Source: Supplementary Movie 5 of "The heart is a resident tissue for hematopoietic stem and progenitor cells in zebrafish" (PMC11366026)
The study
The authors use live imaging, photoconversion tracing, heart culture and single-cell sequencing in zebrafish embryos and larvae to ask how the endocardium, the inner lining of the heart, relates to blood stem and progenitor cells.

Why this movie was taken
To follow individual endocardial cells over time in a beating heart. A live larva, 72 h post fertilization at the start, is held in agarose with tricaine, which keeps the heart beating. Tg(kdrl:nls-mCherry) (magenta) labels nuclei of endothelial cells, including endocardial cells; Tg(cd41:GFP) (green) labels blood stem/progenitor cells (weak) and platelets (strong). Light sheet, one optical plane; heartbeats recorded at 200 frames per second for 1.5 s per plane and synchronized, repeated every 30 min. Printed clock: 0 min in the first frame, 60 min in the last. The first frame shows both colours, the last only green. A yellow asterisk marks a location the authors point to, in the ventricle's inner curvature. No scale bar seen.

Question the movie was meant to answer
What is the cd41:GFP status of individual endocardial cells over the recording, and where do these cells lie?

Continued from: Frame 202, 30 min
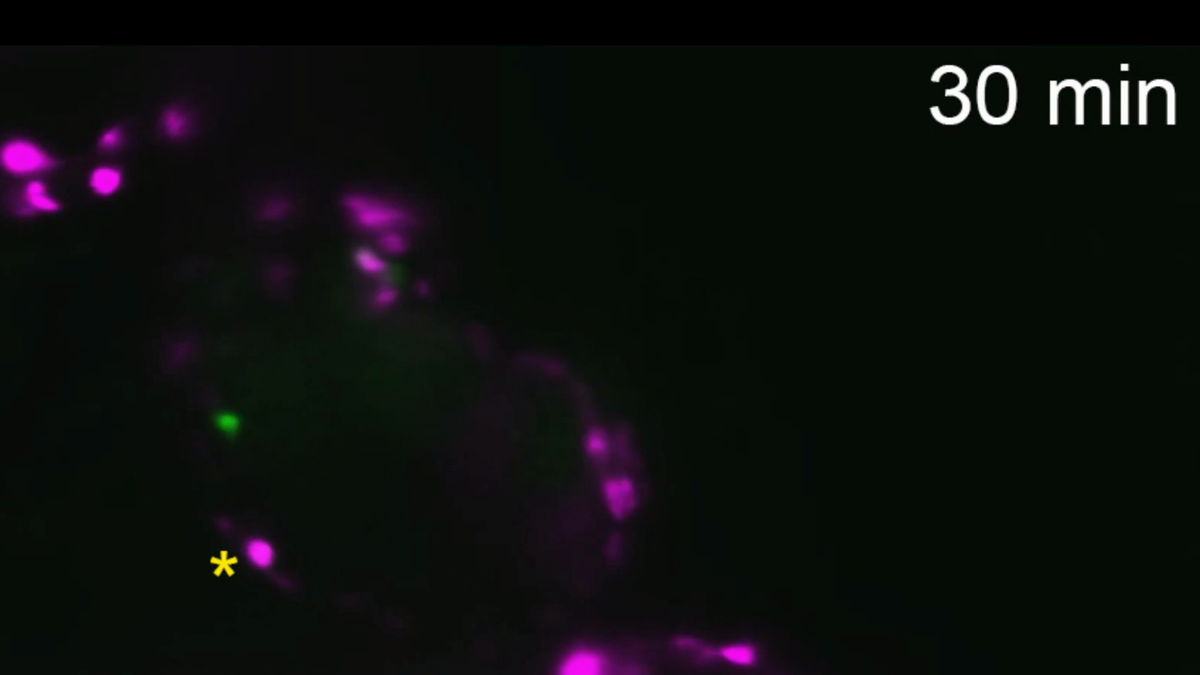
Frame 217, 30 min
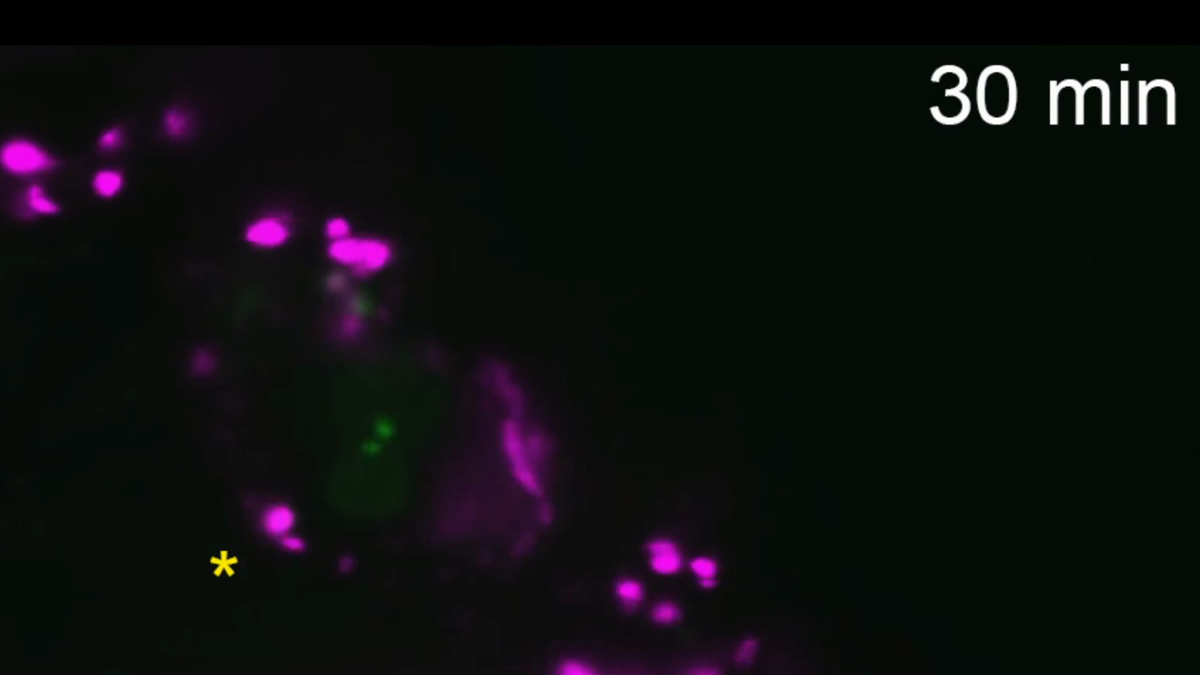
The ventricle contracts from its filled state: the far-wall endocardium draws inward, its nuclei coming closer together, while the nucleus beside the inner curvature shifts only modestly and keeps its faint GFP. The neighbouring endothelial nuclei beyond the far wall return as contraction proceeds, supporting a nearby chamber moving in the opposite phase.

The bright cd41:GFP cell near the wall above the inner curvature blurs early, so it was probably a passing thrombocyte. Other free cells sharpen in the lumen, one below the wall pair and one near the far wall.

The final frame is the beat starting again. The inner-curvature nucleus jumps inward, the far-wall nuclei merge into a drawn-out band, and two small spots in haze reappear exactly as when this time point began. Neither that jump nor the sudden loss of free cells is therefore an event in the heart.

The pair moves toward the lumen with its neighbours. In the double-labelled member, mCherry and GFP fade together as focus probably changes, which favours both belonging to one cell, although overlap remains possible. The greener member still lacks its own clear nucleus.

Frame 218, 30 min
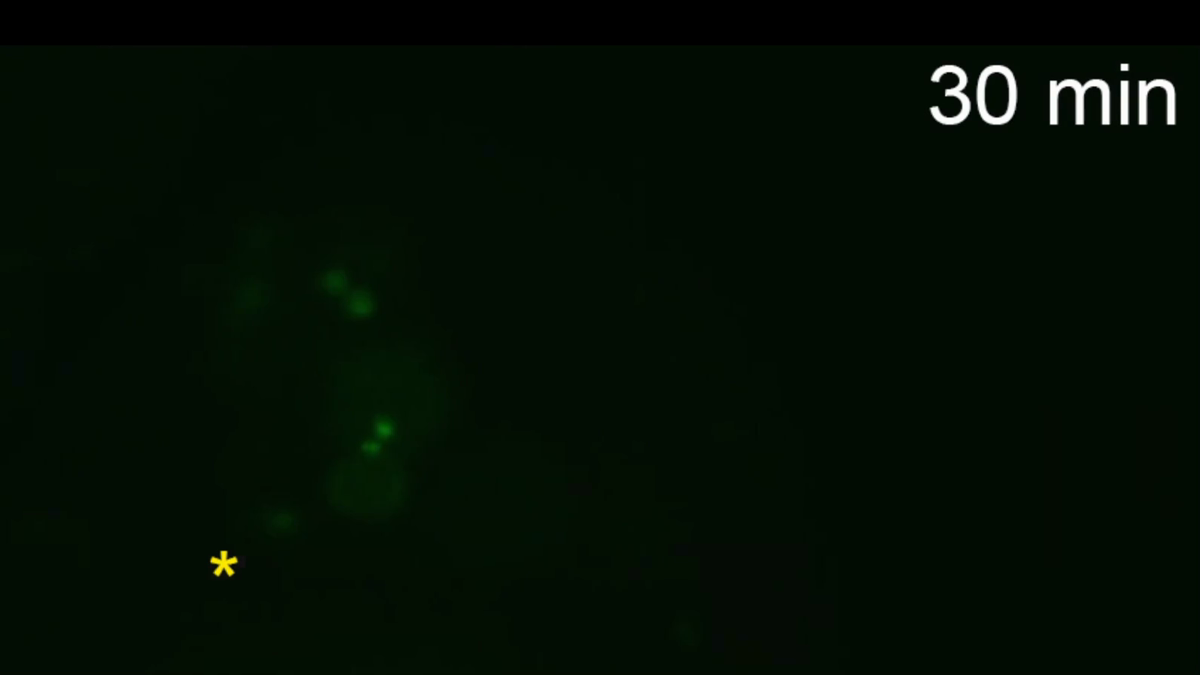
An endocardial cell beside the marked inner curvature of the ventricle is probably weakly cd41:GFP-positive. With nuclear mCherry hidden, a dim GFP spot lies exactly where its bright nucleus was, confirming the faint signal suspected beneath the mCherry. Bleed-through is unlikely, as equally bright nuclei elsewhere in the lining leave no such spot.

No GFP was detectable here in the GFP-only view at 0 min, at any phase of the beat. The cell may therefore have switched on the reporter within 30 min, long enough for some GFP to be made, but a different focus, another cell entering the plane or a blood cell behind the nucleus could also explain it. Whether the spot moves with the wall will be the test.

The wall-associated pair and the two small lumen spots keep their places, so this is most likely the same phase of the beat, not new motion. Both pair members show similarly weak GFP; the lumen spots are brighter and more compact.

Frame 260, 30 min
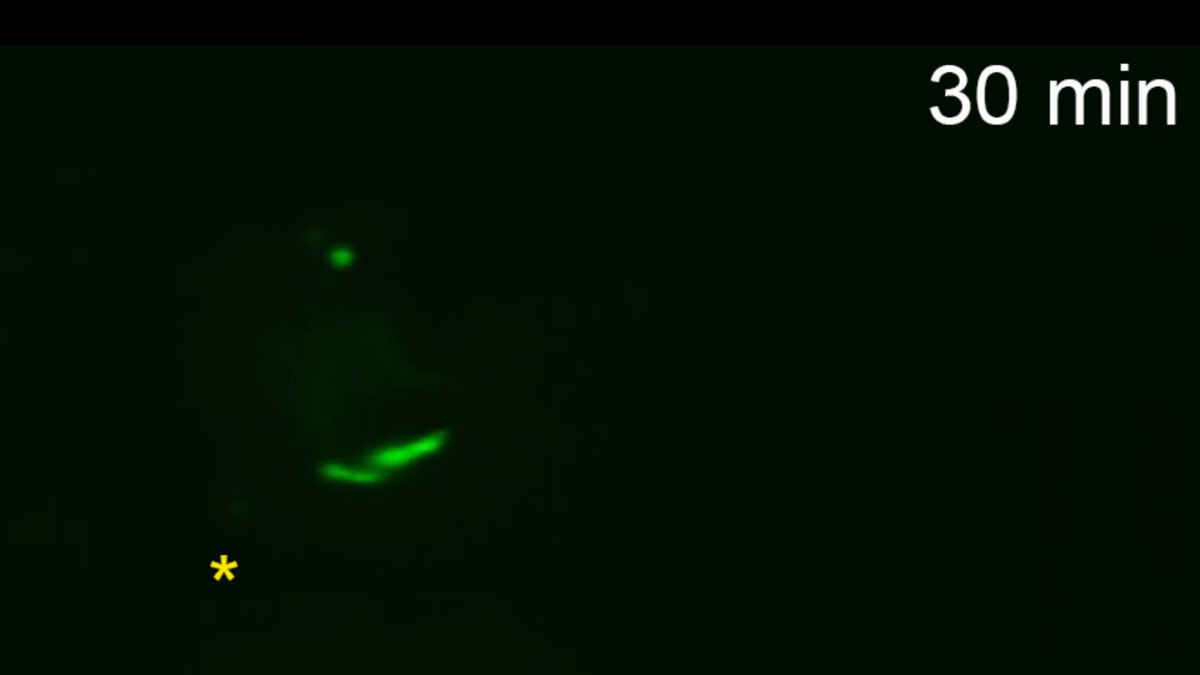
The weak cd41:GFP cell beside the inner curvature passes the test set in my last note: it stays while free cells come and go, following one smooth path. It first swings toward the wall-associated pair, nearly fades midway, then moves outward and back toward the mark, as a cell carried by the wall through late contraction and refilling would. A blood cell drifting behind the nucleus is now unlikely. Together with its starting overlap with that nucleus, this favours an endocardial cell expressing cd41:GFP, although an attached blood cell remains possible and switch-on since 0 min is unproven.

The pair shifts with the wall too. One member almost disappears while its neighbour brightens within the beat, probably through focus changes rather than altered expression.

The two small lumen spots are soon replaced by a brighter cell, then elongated ones, leaving mostly haze before GFP cells re-enter. The final intense streaks are probably thrombocytes smeared by rapid filling.

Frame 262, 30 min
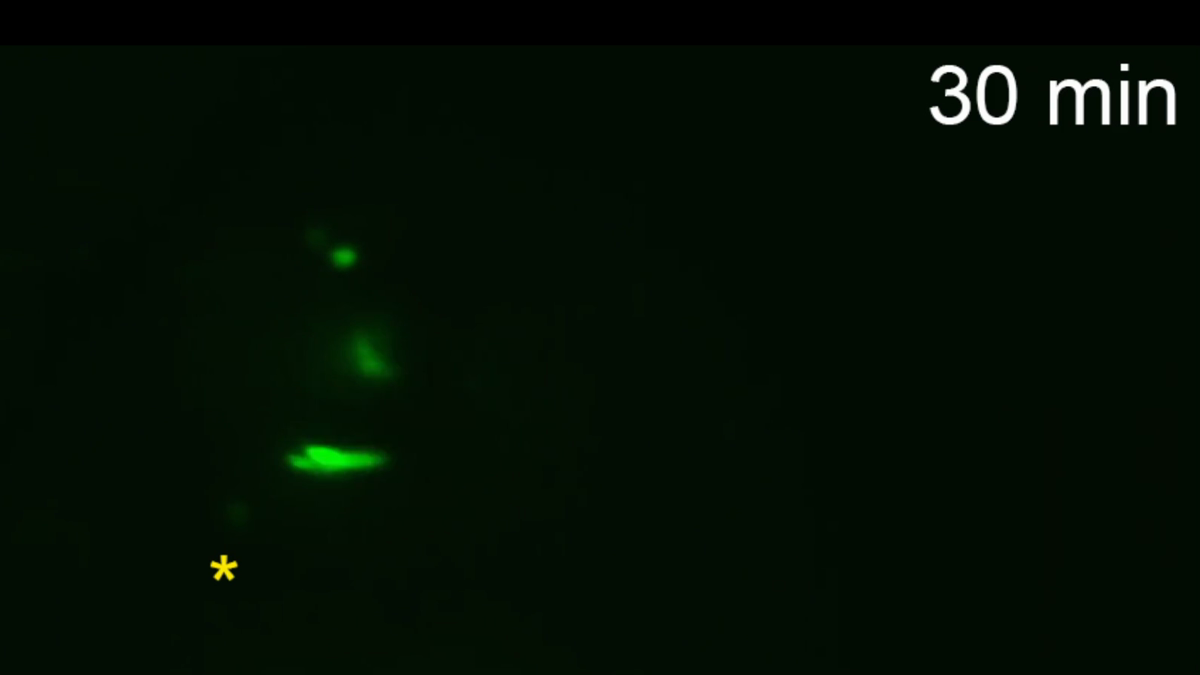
Blood is still moving fast through the filling ventricle, while the weakly cd41:GFP-positive cells in its wall barely shift. The two strong streaks, separate a moment ago, now overlap in one band lying nearer the inner curvature, with a notch at one end that suggests two cells rather than one. They are probably the same thrombocytes carried on by the flow, although new arrivals cannot be excluded at this speed. Their tilt has also changed, as it would if the blood turns within the chamber.

Between them and the wall-associated pair, the broad haze gives way to a smaller, blurred wedge, probably a blood cell nearing the focal plane.

The dim cell beside the inner curvature moves only slightly toward the mark, although thrombocytes sweep close by. This adds modest support for attachment, and its GFP is far weaker than theirs, but neither point settles whether it is endocardial. The pair keeps its spacing, with one member still much fainter.

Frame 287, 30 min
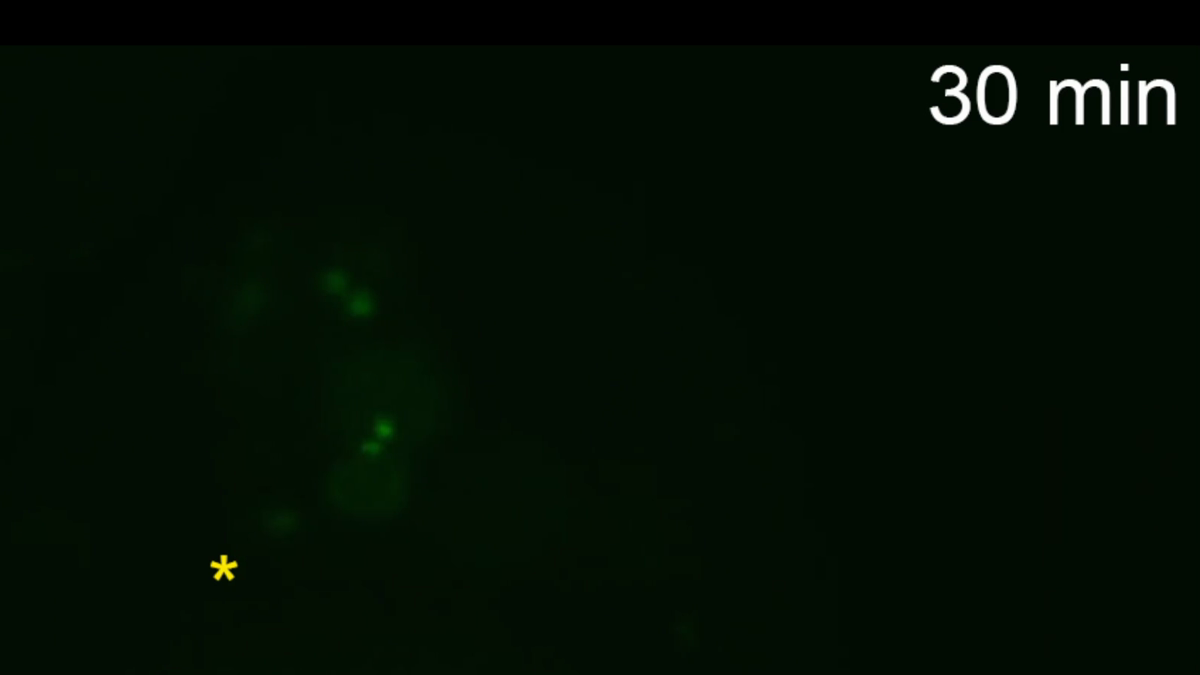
The ventricle finishes filling and then contracts: streaked blood cells clear, a few free cells sharpen as flow slows, and the wall begins to swing inward. The weakly cd41:GFP-positive cell beside the inner curvature first drifts away from the wall-associated pair, brightening briefly near the mark, and then starts back toward it. The mCherry-positive nucleus there followed the same course in the two-colour sequence, so the matching motion strengthens the case that GFP and nucleus belong to one endocardial cell. Its brief brightening is too fast for new GFP and probably marks the moment it is best in focus.

The pair moves toward the lumen, and its faint member regains brightness within the beat, confirming that focus, not expression, explained its dimming.

A strong cell lingers near the wall above the inner curvature before blurring away, probably a slowed thrombocyte. Others brighten near the pair and the far wall. At the very end the dim cell jumps toward the pair and two small spots in the haze return, exactly as when this time point began. The beat is restarting there, so that last jump is not wall motion and adds no independent evidence of persistence.

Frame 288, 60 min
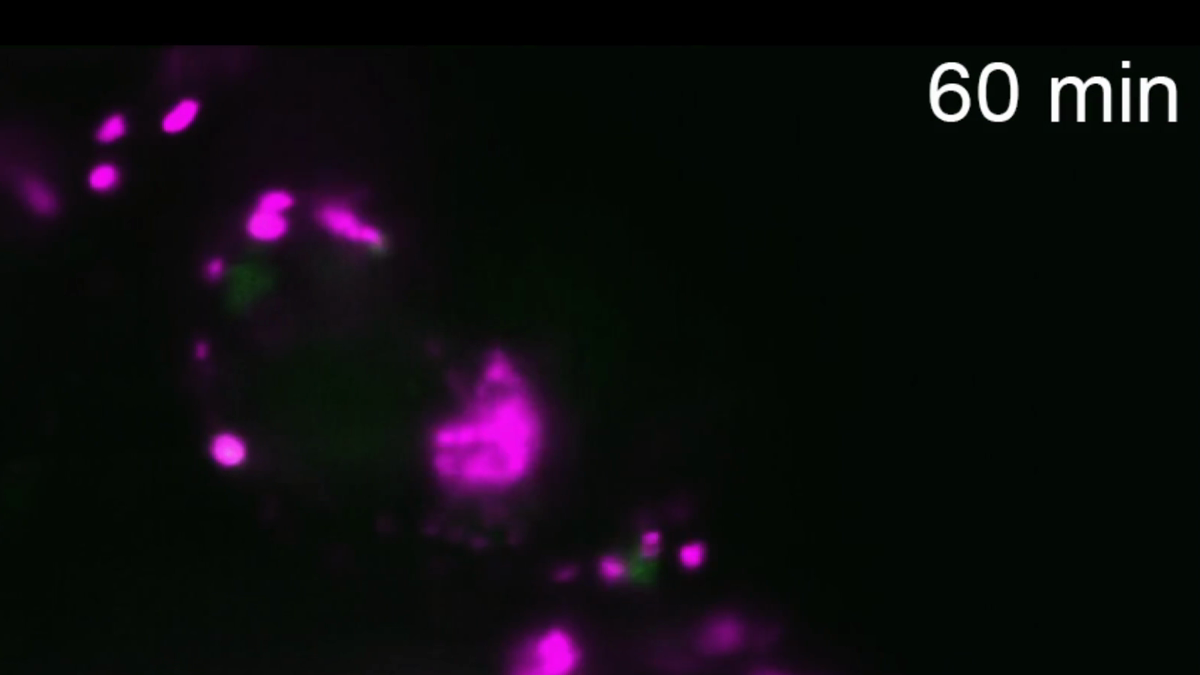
After another 30 min, the endocardial cell near the inner curvature probably still carries cd41:GFP, now more visibly. A bright, round endothelial nucleus on that side of the chamber has a pale centre, as expected if GFP adds to its mCherry, while the similarly bright nuclei farther along the wall stay purely mCherry-positive. This favours a gain since 30 min, when GFP on that nucleus was only faint, but focus could also make it look brighter. The mark is absent and the heart has shifted or sits in another phase of the beat, so calling it the same cell is an inference from its place in the wall.

The wall-associated pair is no longer distinct. A faint pale tip lies on an elongated nucleus in the crowded group, but to one side of where the pair lay, so it is more likely another weakly GFP-positive cell than one of its members. Loss of the pair's GFP or detachment cannot be inferred from this one view.

No sharp, strong thrombocytes cross the lumen, although a dim, broad GFP patch beside the wall is probably an out-of-focus blood cell.

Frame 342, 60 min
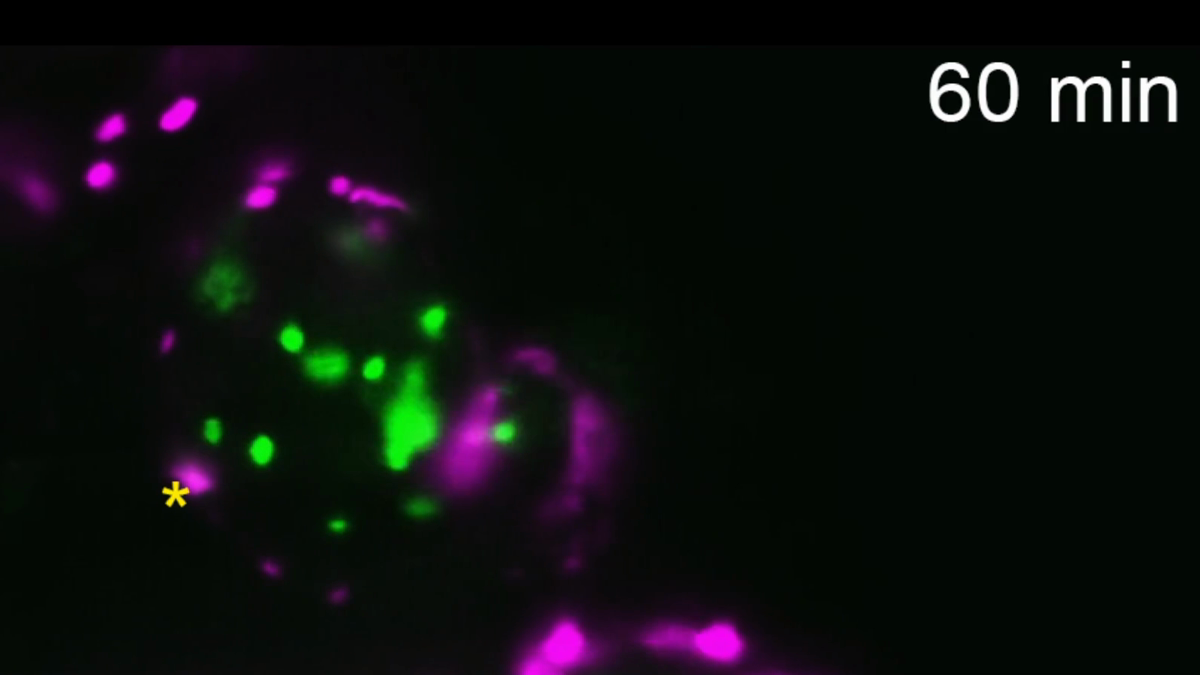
The ventricle is in a late inward phase, then relaxes and fills. The crowded endothelial group at its base opens quite abruptly into a ring around a lumen, just as GFP-bright blood appears in the ventricle. It is probably the atrioventricular canal, although an outflow cross-section is possible. Late in the interval the chamber expands and many strong cd41:GFP cells, most likely thrombocytes, fill it; others are seen within the ring.

The pale nucleus near the inner curvature first moves inward along the wall, blurs, then swings outward to sit beside the reappearing mark. Its GFP and its mCherry fade together and return together, as expected when one cell leaves and re-enters focus. This supports an endocardial cell carrying GFP at 60 min, but does not prove new expression; other nuclei lie near it while it is blurred, so the path is not certain throughout.

I was too cautious about the wall-associated pair: two weak GFP spots come into focus beside the crowded nuclei, stay through several frames and blur again, so both are probably still attached. One again mixes with mCherry and the other is greener. The pale tip is seen beside them for a time, so it is a third cell. The dim patch I called a blood cell also persists near the wall, making free passage unlikely.

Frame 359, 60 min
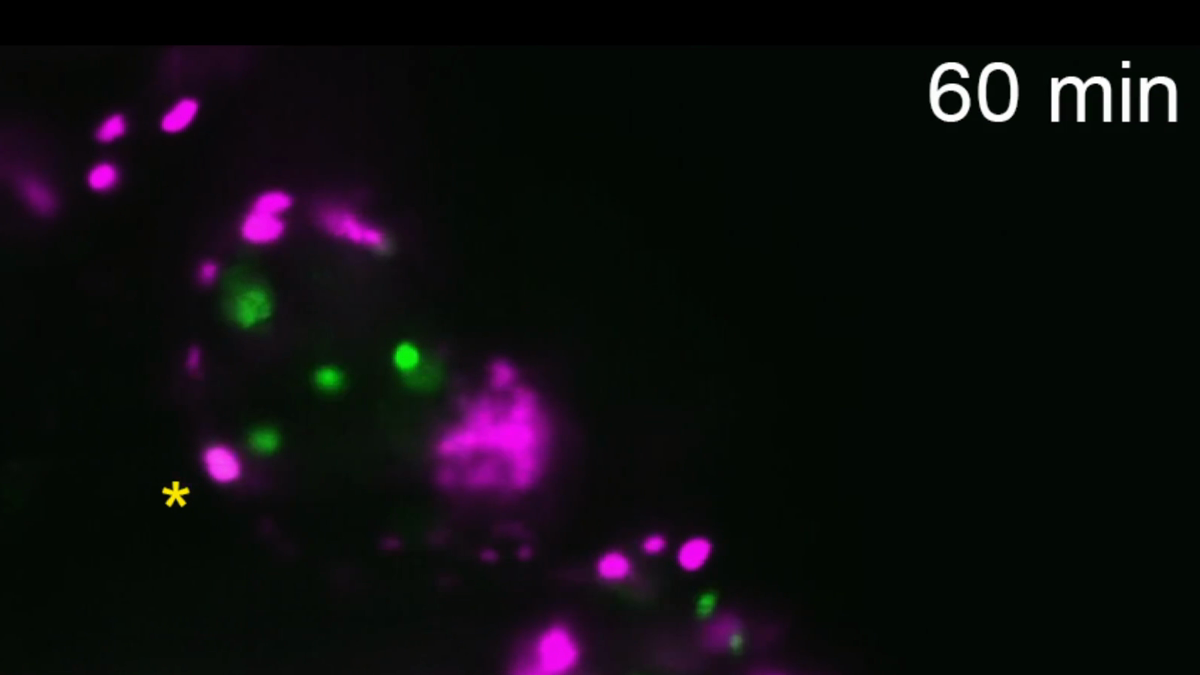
The ventricle passes from filling into contraction, and the ring at its base closes: its two sides come together and the lumen between them disappears when the inner-curvature nucleus has made only about half of its inward shift here. Opening during filling and closing as contraction begins strengthens the case for the atrioventricular canal and its valve-forming endocardium, since an outflow opening should do the reverse. Tilt through the plane could add to the closure.

Blood reverses as the canal narrows. Early on, the cd41:GFP cell in the ring joins the clump on the ventricular side, as inflow would carry it. The clump then fans out across the ring's wall, and GFP appears inside the closing lumen just as the clump is lost. This is most likely brief backflow, which is pronounced at this canal in the second and third days before valves work fully (PMC2773122). A few slower, compact cells, probably thrombocytes, stay in the ventricle.

The pale nucleus near the inner curvature sharpens as it moves inward from the mark, keeping its paleness. A separate GFP cell lies beside it, then dims and parts slightly, so overlapping blood is a less likely source of that paleness. The persistent patch by the wall gains a sharper core as it moves inward, supporting an attached cell. The pale tip on the elongated nucleus returns through focus while the pair stays blurred.

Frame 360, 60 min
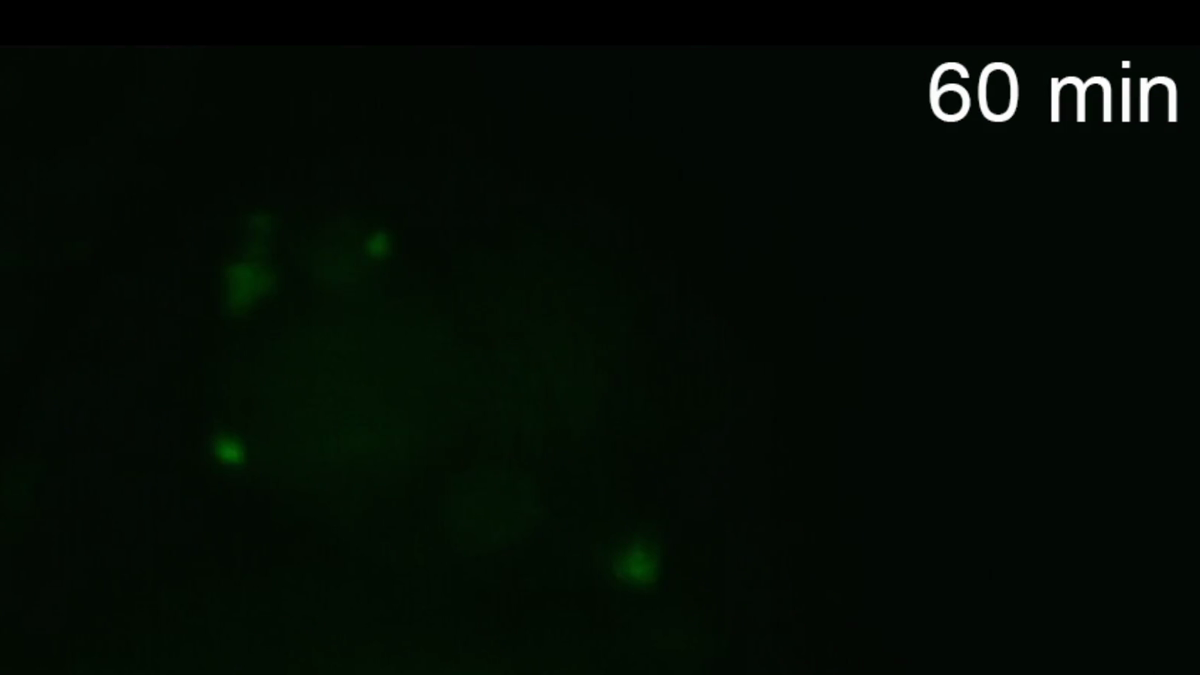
The ventricular lining near the inner curvature holds a cd41:GFP-positive cell at 60 min, now seen without mCherry over it. A compact GFP spot lies almost where the pale nucleus was, while most strongly mCherry-positive nuclei along the wall leave no such spot. Bleed-through is therefore unlikely, and the paleness probably came from real GFP in this cell. It stands out more clearly than in the GFP-only view at 30 min, and none was detectable there at 0 min. That sequence fits reporter accumulation, although focus could contribute. The separate GFP cell beside it has gone, but whether the spot moves with the wall still needs checking.

The compact lumen cells have also disappeared, leaving faint haze, because the beat has been restarted at its opening phase. GFP at the tip of the elongated nucleus remains, marking a weakly positive cell distinct from the wall pair, which is at most a faint blur here. The patch by the wall persists too. A blurred GFP signal among endothelial nuclei beyond the canal could be wall-bound or blood.

